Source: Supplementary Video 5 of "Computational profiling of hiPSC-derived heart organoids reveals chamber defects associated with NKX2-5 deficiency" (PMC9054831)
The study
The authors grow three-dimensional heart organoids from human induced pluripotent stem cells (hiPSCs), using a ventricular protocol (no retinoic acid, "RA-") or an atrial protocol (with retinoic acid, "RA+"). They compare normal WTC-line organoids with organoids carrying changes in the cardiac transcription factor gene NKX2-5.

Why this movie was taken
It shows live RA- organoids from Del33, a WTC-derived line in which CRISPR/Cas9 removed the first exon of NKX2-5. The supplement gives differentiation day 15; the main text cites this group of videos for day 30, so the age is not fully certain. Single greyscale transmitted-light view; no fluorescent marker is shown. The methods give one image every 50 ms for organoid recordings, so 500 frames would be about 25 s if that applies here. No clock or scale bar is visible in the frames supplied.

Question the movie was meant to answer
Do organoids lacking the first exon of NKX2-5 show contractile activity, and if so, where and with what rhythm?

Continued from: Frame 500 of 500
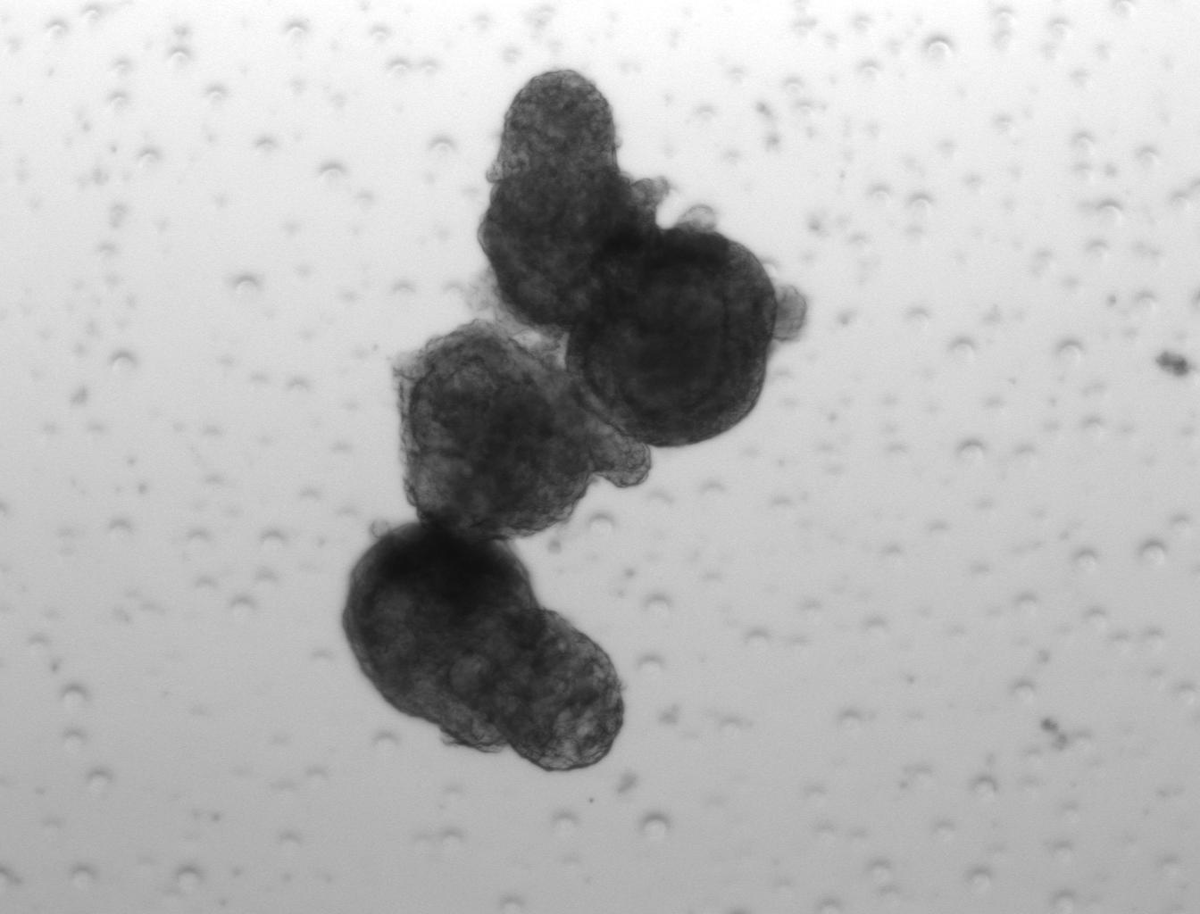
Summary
The Del33 organoids include muscle that beats without nerves, and it does so in several places. In the elongated organoid, cells probably depolarise spontaneously, calcium enters and triggers further release, sarcomeres shorten, and calcium removal with elastic recoil restores the lobe. Its free lobe narrows by about 7% and bends away from the bud (frame 62), then returns to its long resting shape (frames 37 and 200). It contracts eleven times, starting near frames 13, 60, 107, 156, 204, 250, 296, 343, 393, 441 and 488.

Smaller movements, of a few percent or less, recur elsewhere. The rounded and elongated organoids rock together, while the middle organoid's small bud deforms, ten times (for example frame 278). The far organoid's outer lobe contracts seven times (frames 14, 83, 166, 230, 313, 395 and 460). The pale outer bud of the rounded organoid twitches thirteen times (for example frame 142), and the middle organoid deforms briefly four times (frames 81, 211, 319 and 433). Each starts abruptly; debris beside the tissue stays still.

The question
Yes: tissue lacking the first exon of NKX2-5 contracts, in more than one region. At 50 ms per frame, the elongated lobe beats every 2.3-2.5 s, about 25 per minute, almost like a clock. The rocking averages 22 per minute, the far lobe 16, the outer bud 33 and the brief middle movement 10, all less regularly. The chain as a whole therefore has no single rhythm.

The movie answers only partly for Del33 organoids generally, because it shows one cluster and out-of-plane contractions could be missed. Without WTC organoids matched for age, neither the slow rate nor the asynchrony can be attributed to the deletion. In other work, NKX2-5-null human cardiomyocytes contract at a similar rate to heterozygous controls but less synchronously (PMC5893543).

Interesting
First, touching organoids beat out of step. I am confident of the separate rhythms, but not of their cause. NKX2-5-null cells lost connexin 43 in one study (PMC5893543), whereas another knockout kept it strong (PMC10487652); poor contact or non-muscle tissue at the seams would also do. Calcium or voltage imaging across the seams, pacing each organoid, and staining for connexin 43 and troponin would separate these.

Second, eight of the nine swings after the lobe's first beat follow a lobe beat by 5-12 frames, one comes 28 frames after, and one lobe beat is skipped. Weak conduction with variable delay could explain this, as could mechanical triggering or chance alignment of similar rhythms. My confidence is moderate at best. Separating the two organoids, or pacing the lobe at several rates, would test it. The source of the swing, perhaps muscle near the middle organoid's small bud, is a guess.

Third, the lobe bends repeatedly in the same direction, which suggests that muscle is concentrated or aligned on one side, or that the base is anchored asymmetrically. Its recovery looks slow after some beats because the swing displaces it again, so variable calcium clearance need not be invoked. Whole-mount sarcomere staining after motion mapping, then filming the separated lobe, would test the arrangement.

